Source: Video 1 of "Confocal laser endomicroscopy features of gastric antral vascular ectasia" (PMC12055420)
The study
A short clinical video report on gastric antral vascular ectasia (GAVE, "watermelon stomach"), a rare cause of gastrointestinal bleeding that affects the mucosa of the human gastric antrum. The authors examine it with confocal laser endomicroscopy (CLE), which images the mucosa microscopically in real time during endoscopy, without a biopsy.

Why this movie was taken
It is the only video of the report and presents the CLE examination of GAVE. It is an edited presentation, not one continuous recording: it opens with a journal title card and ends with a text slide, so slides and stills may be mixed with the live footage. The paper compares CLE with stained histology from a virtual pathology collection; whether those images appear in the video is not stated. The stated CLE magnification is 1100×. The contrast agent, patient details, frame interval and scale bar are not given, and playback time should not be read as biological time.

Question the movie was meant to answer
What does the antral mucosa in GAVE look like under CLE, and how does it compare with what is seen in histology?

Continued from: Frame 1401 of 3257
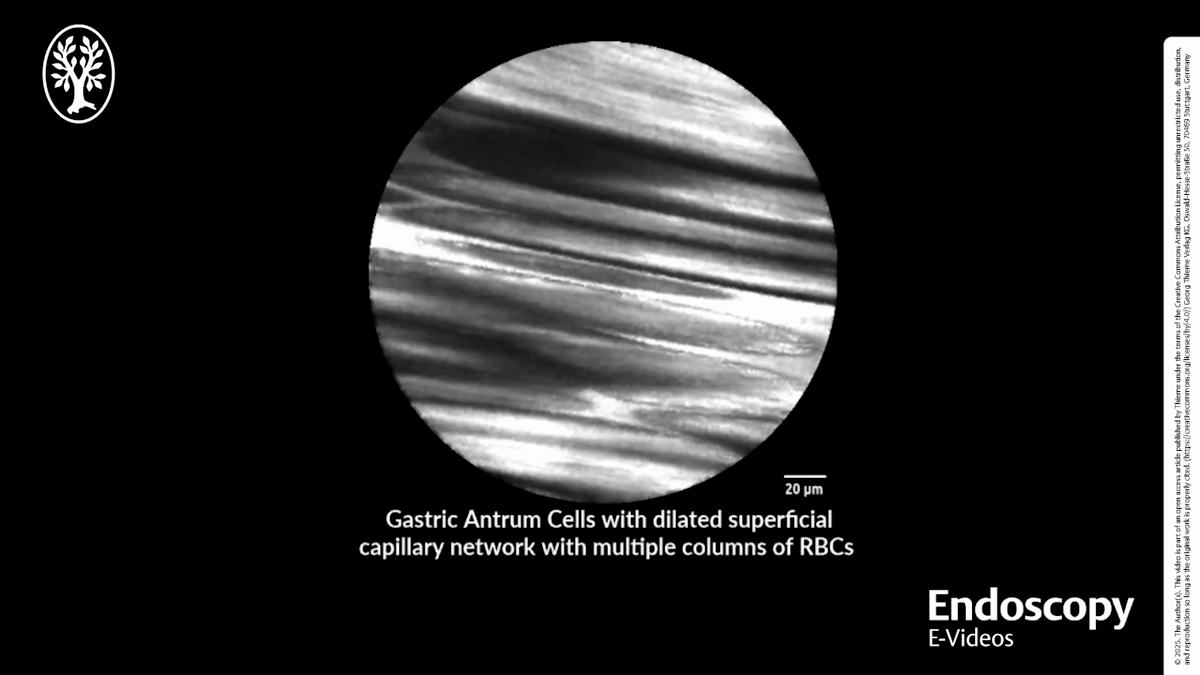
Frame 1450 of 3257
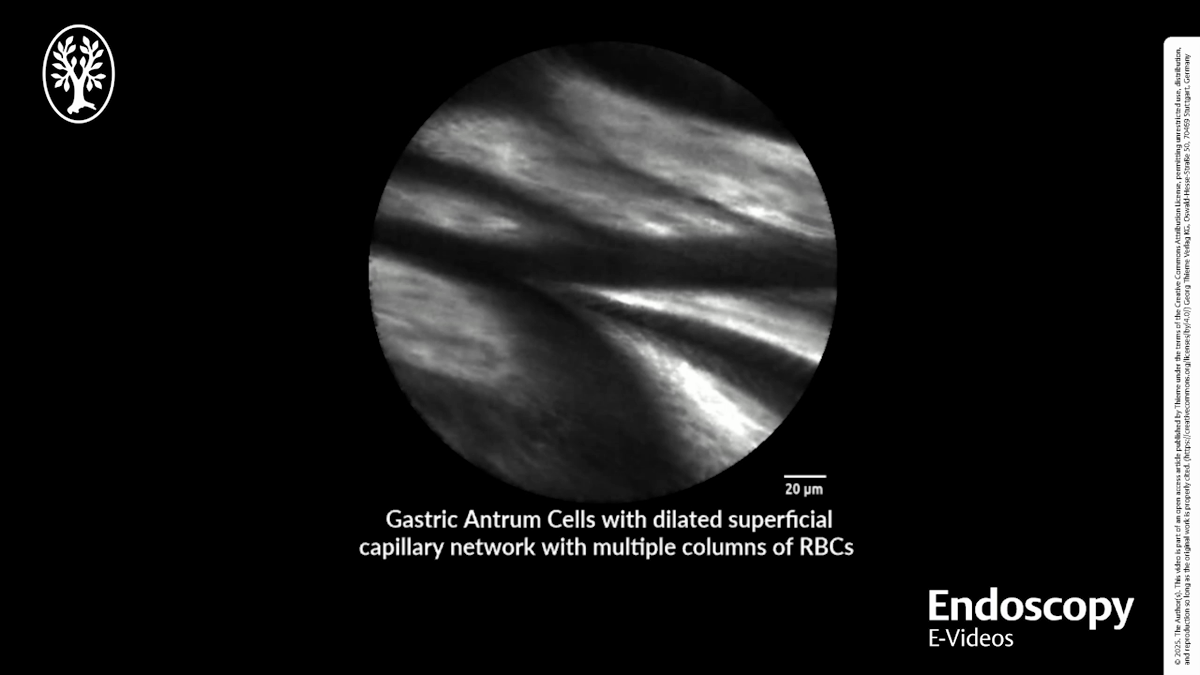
Red cells now appear most plainly as the columns the authors' caption describes. Along one stromal margin two rows of dark bodies, each about 5–8 µm, lie in file within bright sheaths for more than 100 µm, as red cells outlined by plasma would in capillaries cut lengthwise. Sliding has probably drawn the rows out, so their length is not reliable, but vessels carrying one file of cells need not be ectatic.

The foveolar epithelium shows itself as a continuous dark sleeve around each stromal core. One sleeve carries comb-like striations about 6–7 µm apart, the right spacing for columnar cells standing side by side, and another fans about 40–50 µm out from its core. Between sleeves a smooth, dimly dyed wedge of lumen appears, so much of each dark "cleft" in earlier notes is two facing epithelial sheets, which still largely exclude dye.

Elsewhere the capillary evidence stays patchy. A broad core holds scattered dark spots of about 7–10 µm, and a core beside a groove junction has similar spots clustered within a bright surround. Another contains a bright-rimmed loop roughly 12 by 25 µm, at most mildly widened. Stromal cells could look like isolated spots, though less like files.

Rounded cores alternate with drawn-out ones, including the current view, which supports sliding rather than muscle fibres as the source of the stripes. No core stays in view long enough to judge flow.

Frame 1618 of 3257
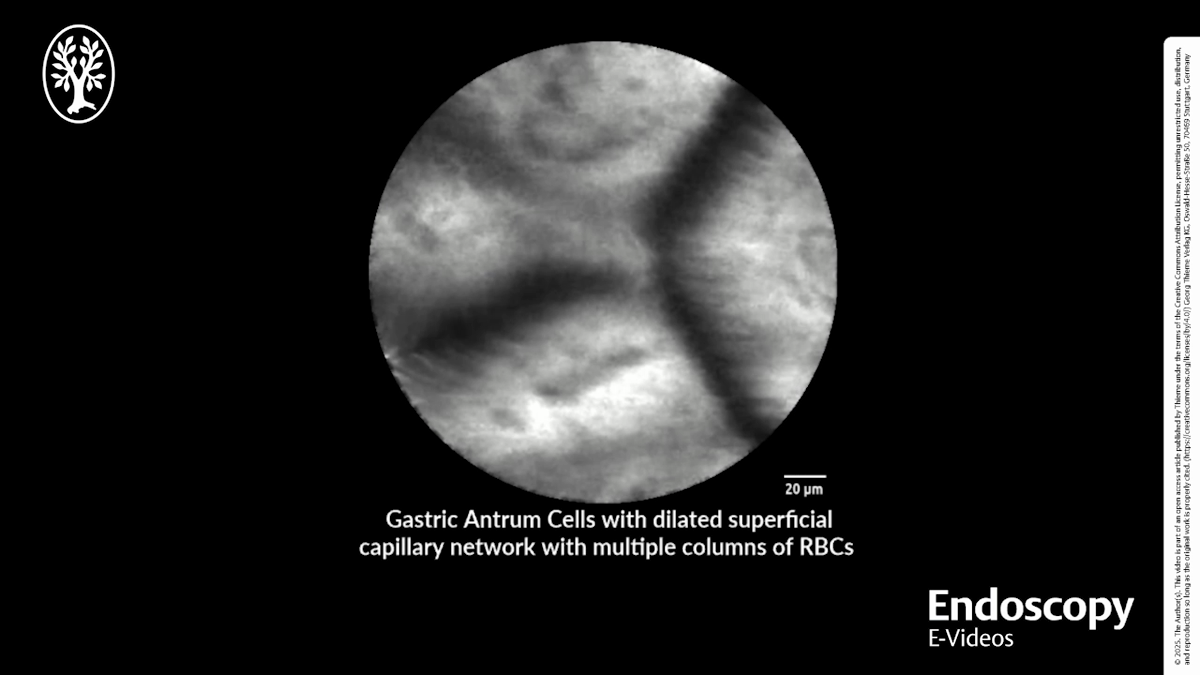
The foveolar lumen now shows how the paired sheets fit together. Soon after the previous view, an intensely dyed pool with three drawn-out corners, roughly 50 µm across, fills the space where dark sleeves part. Nearby the same lumen narrows to a thin bright line within the dark sleeve between cores, with small bright triangles where sleeves meet. Dyed fluid or mucus trapped between facing epithelial sheets explains all these forms. How the dye got there is not shown, but in other antral CLE after intravenous fluorescein, normal mucosa keeps the dye within the tissue and luminal dye is scored as leakage (PMC5590914), so leakage is the likelier source if this dye was given by vein.

Small cores about 40–50 µm across, one enclosing a bright-rimmed loop, give way to cores over 100 µm wide with comb-like edges, probably because the optical plane or site changes from fold tips to broader stroma.

After renewed sliding, the current view holds three dark groove arms. The lower core carries a dark streak about 50 µm long and 7 µm wide, and the upper core a curved band about 10 µm wide. Both fit red-cell-filled capillaries, the curved one perhaps tortuous, but neither is clearly ectatic. Flow remains undecided.

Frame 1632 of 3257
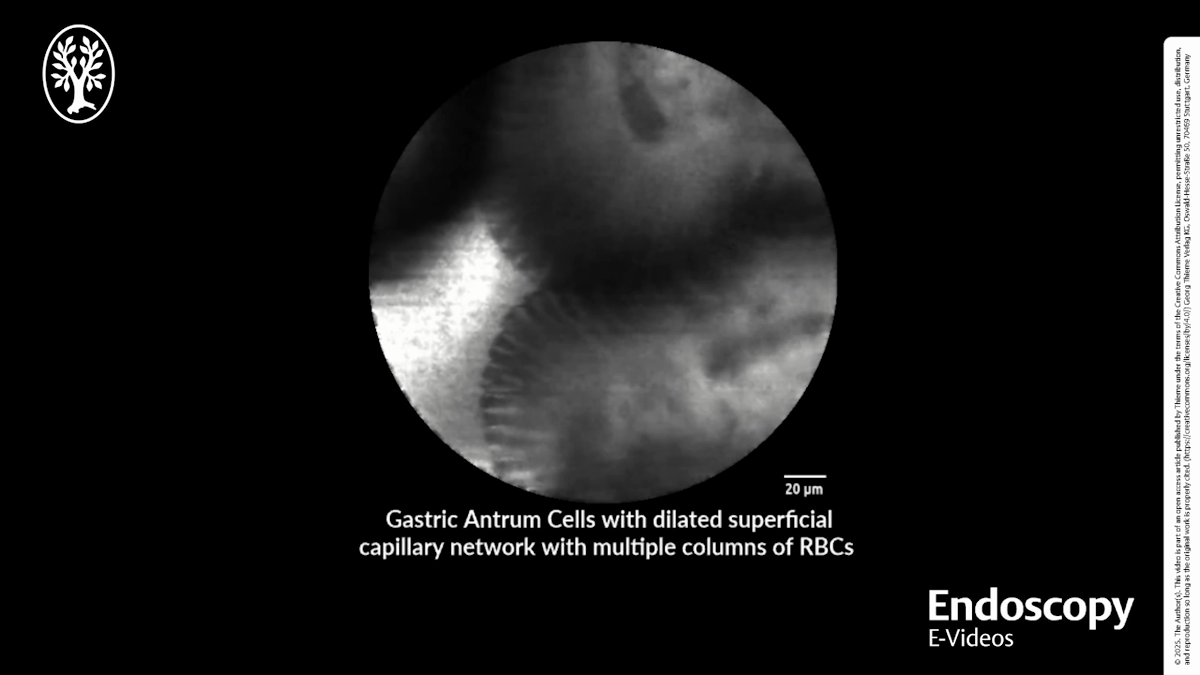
The foveolar epithelium now turns its luminal face toward the probe at what is probably a new site. A bright, finely grained pool narrows to a point exactly where two dark sheets meet, so it is more likely dyed fluid or mucus filling a widened groove than stroma. The columnar cells form a comb along it, about 7–9 µm apart, darkest at that edge, perhaps because their apical mucus excludes dye. Bright lines between them could be dye in intercellular gaps, a possible leak route, although direction cannot be told. The even grain and sharp edge set the pool apart from the stromal cores, which are speckled with dark bodies and fade gradually into epithelium, as the first wedge did.

Behind the epithelium, the cores carry dark profiles: an oval about 14 by 30 µm and a spot about 16 µm across that drifts with the tissue and lengthens into a band, as a curved vessel would when the optical plane shifts. Both widths favour ectatic capillaries packed with red cells. Flow remains undecided.

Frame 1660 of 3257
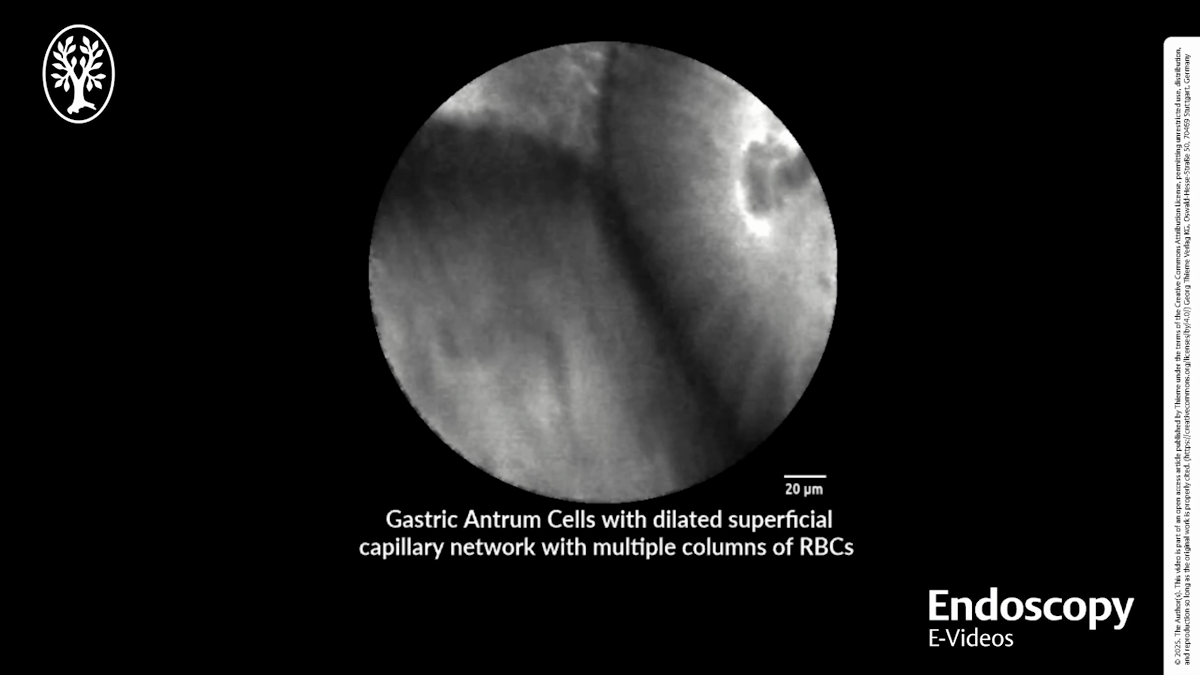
A looping capillary is now the best reading of the vessel in one stromal core. After a brief pass over blurred stroma, the probe settles on a junction of three cores, probably the same one throughout. One core carries a lumpy dark arch about 40 µm across. This becomes an arch around a central spot, with clustered bodies of about 8–9 µm beside it, and finally a hooked profile. A curved vessel packed with red cells would change this way as the tissue and optical plane shift, though separate loops cannot be excluded. The bands are roughly 10–12 µm wide, so only mildly dilated. Their intense rims are probably plasma or dye leaked around the vessel.

The foveolar epithelium ends with its sheets meeting at a dark seam about 10 µm wide, without the earlier bright pool. This suggests a closed groove and supports dye-excluding apical mucus.

The hook barely changes over the last two frames, too briefly to distinguish stasis from slow flow.

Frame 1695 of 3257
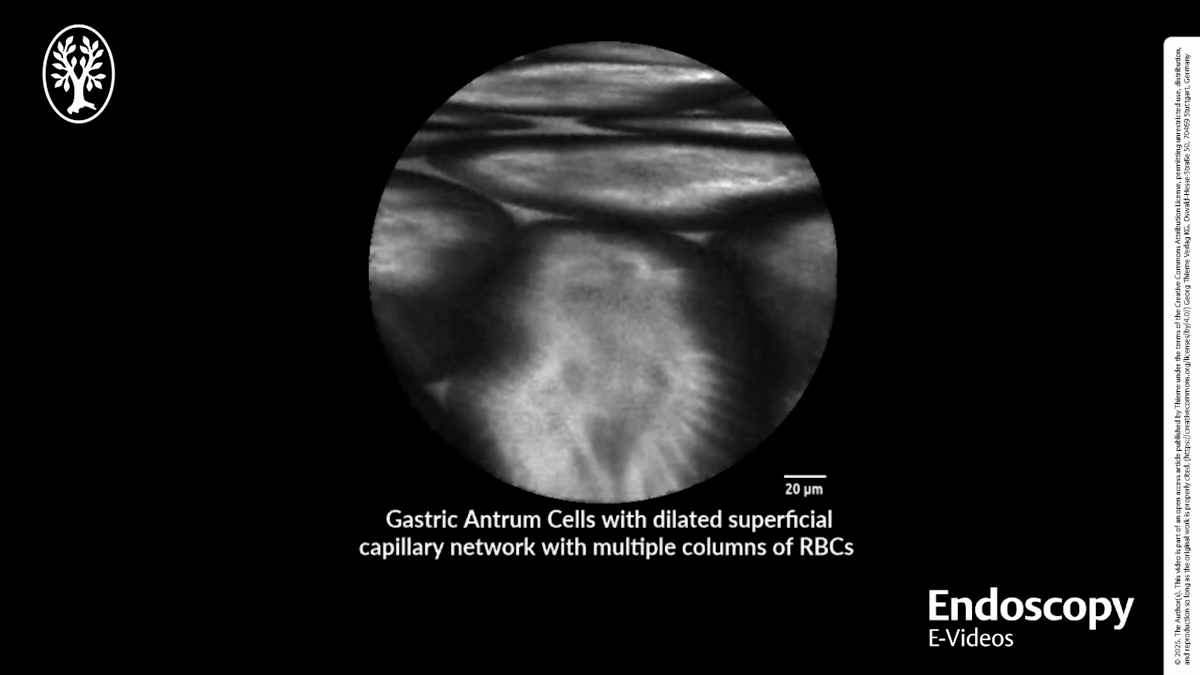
The foveolar lumen, filled with dyed fluid or mucus, separates three epithelium-covered domes at what is probably a new site. The pool is about 40 µm wide, smooth-edged, and carries grains of only a few micrometres, mostly too small for red cells. Bright lines about 10 µm apart cross one dark dome, as dye between columnar cells would.

After sliding and a near-featureless glow, probably dyed fluid, the cores return. The largest, about 95 µm wide, has a dark sleeve with a comb of cells roughly 7 µm apart. Flattened neighbours have the same sleeves and small bright triangles at the junctions, so the lens-shaped stripes are probably cores deformed by sliding or pressure, not muscle fibres.

Inside the large core, dark spots about 10–13 µm across and a wedge up to 20 µm wide could be capillaries cut across. They lack bright rims or distinct red cells, however, so they add little to the case for ectasia, and flow cannot be judged.

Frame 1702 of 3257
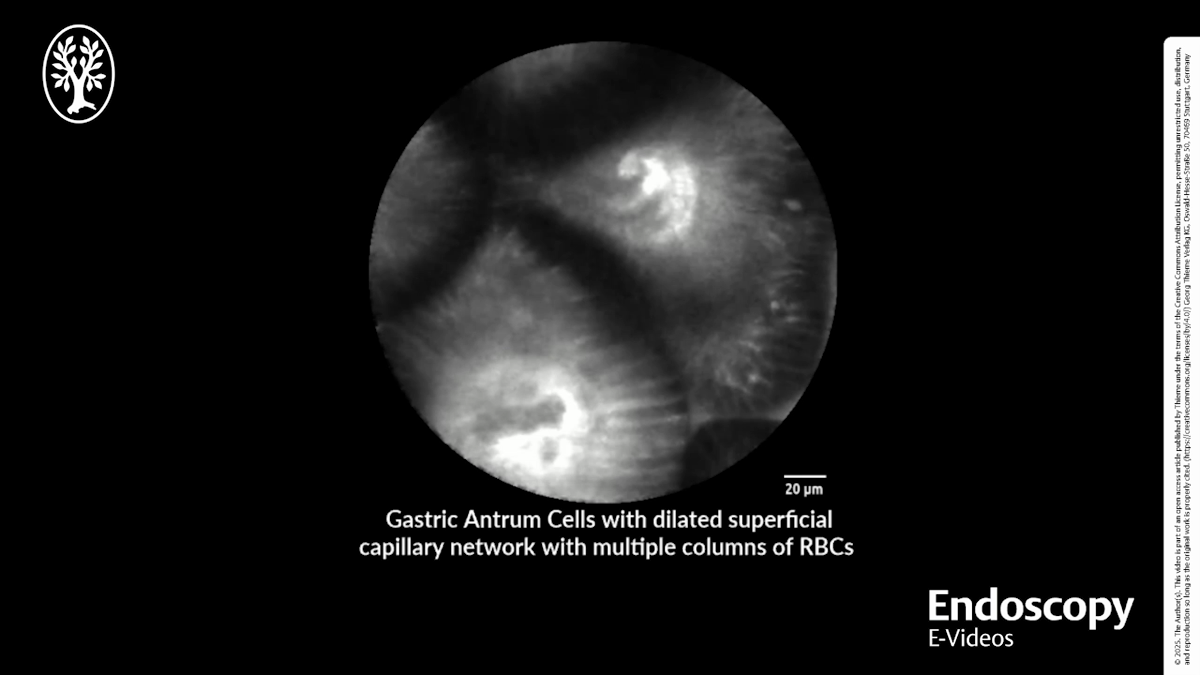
Capillary loops near the tips of the stromal cores now seem to be the main source of dye, because brightness peaks around vessel-like profiles and falls off toward the epithelium. After sliding past a core with one intense patch and a tapering luminal pool, the probe reaches two such cores, probably at a new site. One holds a bright hooked curl about 40 µm across, its band roughly 10 µm wide and faintly cross-barred. This could be a plasma-rich capillary with few red cells, or dye leaked around one, and it resembles the curl seen early on. The other holds a dark, lobed profile about 40 by 14 µm with an intense rim and a round spot beside it, fitting packed red cells in a widened, tortuous loop.

Bright streaks about 9 µm apart run from that core through the epithelium, which supports dye between columnar cells and, less certainly, leakage outward from stroma. Fine bright flecks in a neighbouring dim zone could be dye in cell gaps or mucus. Flow remains undecided.

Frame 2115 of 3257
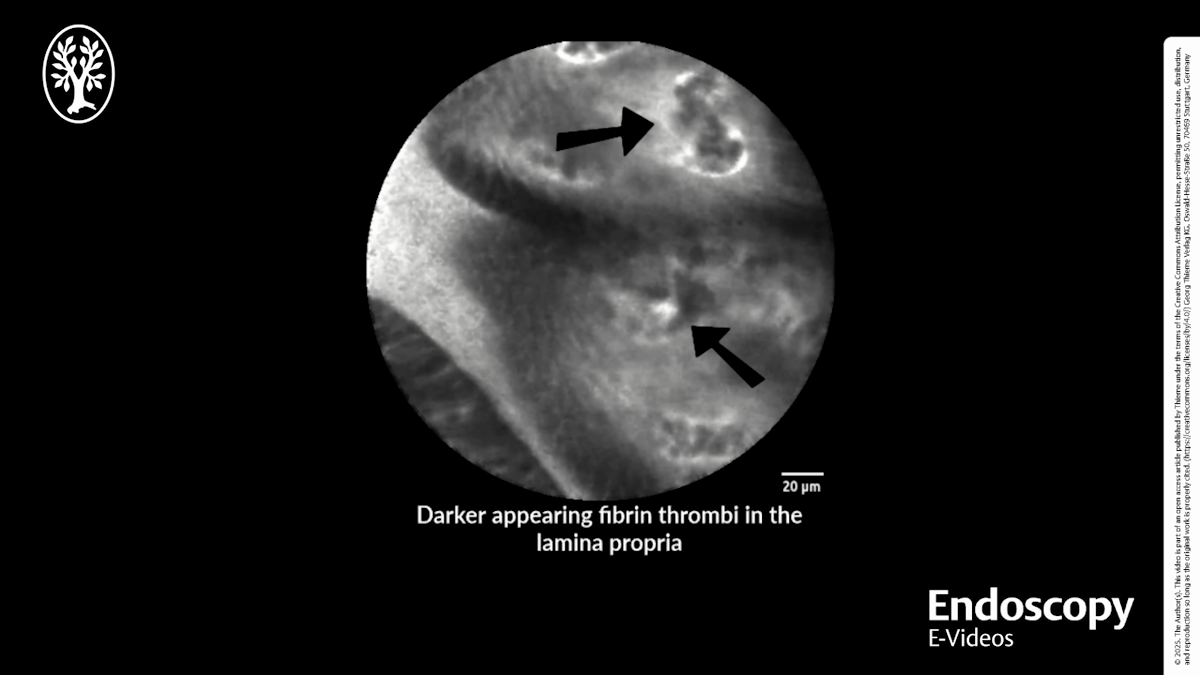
The superficial capillaries now give stronger evidence of ectasia and the first evidence bearing on flow. One core keeps a bright-rimmed oval roughly 55 by 25 µm in view for over 100 frames, its grey interior resolving into dark, barred bodies as the optical plane shifts. Once allowance is made for tissue drift, the bodies keep their places from one sampled view to the next, to within about 2 µm, and the pattern alters only gradually. Streaming red cells would be replaced at once, so blood here is probably standing or creeping. Clot, stacked cells in a sluggish widened vessel, or compression by the probe could each do this, and the playback rate is unknown.

At the next site, two similar profiles, roughly 50 by 25 and 44 by 18 µm, enclose crowded bodies of about 6–8 µm. Packed red cells outlined by plasma would fit, and the widths well exceed a normal capillary. The authors label the upper profile and a more uniform dark wedge about 18 µm wide as fibrin thrombi. The wedge fits a clot better; the upper profile's distinct bodies equally suggest stacked red cells. This site is shown as two held images, so it says nothing itself about flow.

The foveolar epithelium beside the tapering luminal pool forms a dark band about 30–40 µm thick, with fine dots that could be cells cut end-on. The authors call this hyperplasia, but an oblique cut would also thicken it, and no dividing cells are visible.

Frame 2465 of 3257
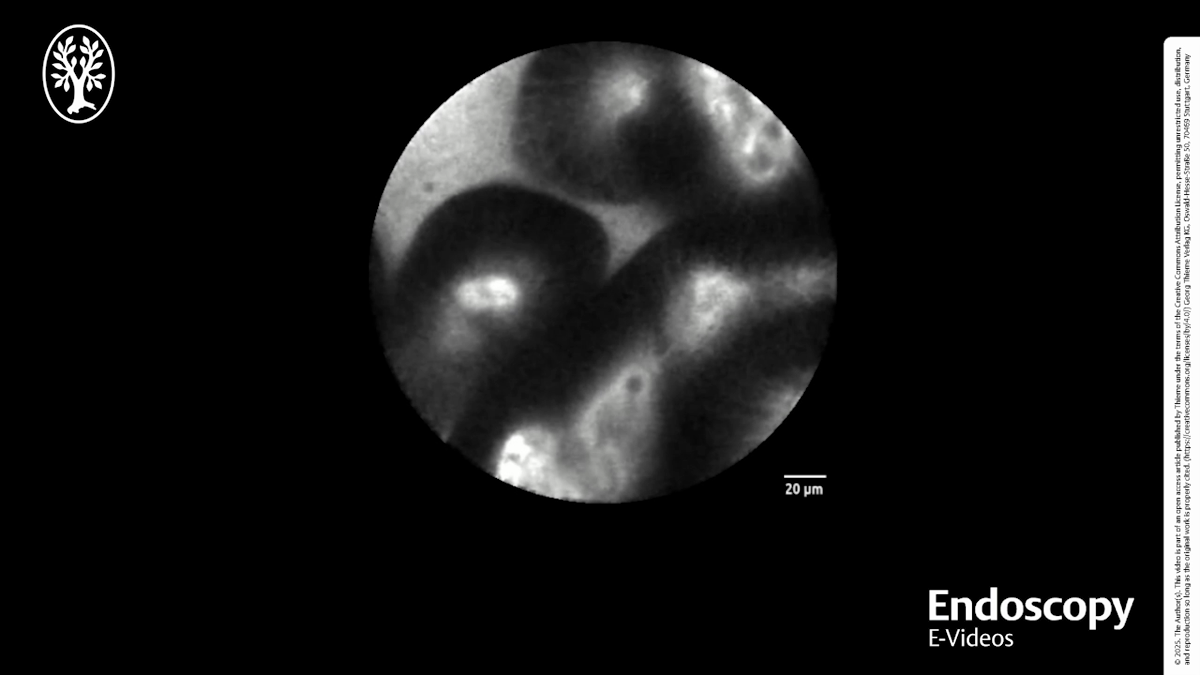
The foveolar epithelium now shows both its leak path and its bulk. Soon after the thrombus label, fine bright outlines about 5–7 µm apart form lace where epithelium meets a broad core, with columnar combs beyond. Dye entering gaps between cells from the stromal side would explain this and modestly supports outward leakage. After sliding, probably at a new site nearer the fold tips, smooth dark sleeves about 40–45 µm thick enclose small cores, one pinched to a thread. That fits the hyperplasia the authors described, though cutting near rounded tips would exaggerate it.

The capillaries are again strongly but patchily enlarged. One core holds a curved dark band joined to an even, round profile about 18 µm wide. Moments later a lumpy serpentine about 12–15 µm wide, probably the same vessel at another depth, winds for about 100 µm across the core, the clearest tortuous loop of this stretch. Farther on, a single smooth, dark disc about 25–30 µm across is hugged by a bright crescent, fitting a very wide vessel cut across and filled with packed cells or clot. By contrast other cores, including the current ones, hold bright-rimmed loops around bodies of only about 8 µm, probably red cells in less dilated vessels. None of these is followed long enough to judge flow.

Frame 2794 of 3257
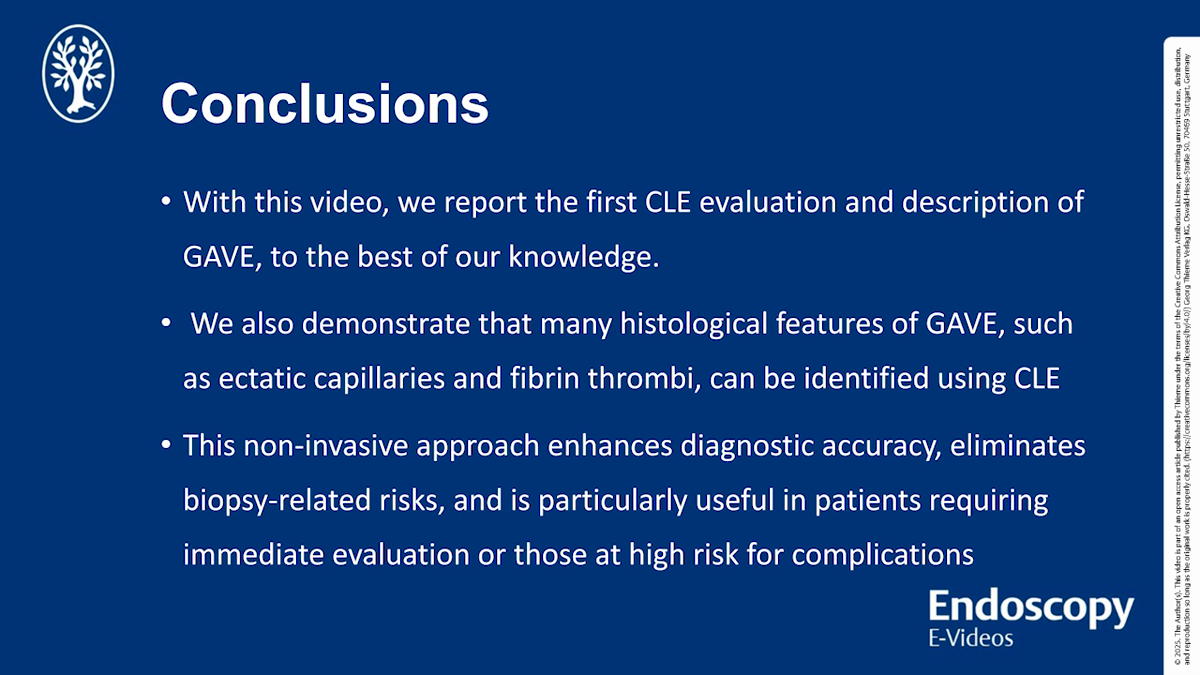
The foveolar epithelium shows its leak path most plainly before the footage ends. Where one epithelial patch meets the luminal pool, bright slits run between its cells, and the pool glows most intensely beside them. Dye escaping through loosened junctions would explain this; in other CLE of the small intestine, dye in gaps between cells and in the lumen is read as leakage from blood (PMC8966729). Luminal dye seeping inward could look similar. Neighbouring sleeves stay dark, so any leak is local.

After sliding, the probe probably reaches the very site that the authors' held images labelled as hyperplasia and thrombi, because the same pool, groove, bright-rimmed oval and lower band recur in the same arrangement. Here the epithelium beside the pool resolves into a honeycomb of cell outlines about 6 µm apart, so it is cut across its cells. The thick dark band called hyperplasia is therefore at least partly an oblique cut. The cores hold several lumpy dark profiles: a bright-rimmed one about 25–30 µm across and bands up to 60 µm long and 15–20 µm wide, fitting clustered ectatic capillaries packed with red cells. The lower band stays packed with separate bodies, and the final view is a held image.

The authors conclude that CLE identifies ectatic capillaries and fibrin thrombi. These views support ectasia well, but thrombi less securely, because packed or standing red cells exclude dye too. Diagnostic accuracy is not tested here.

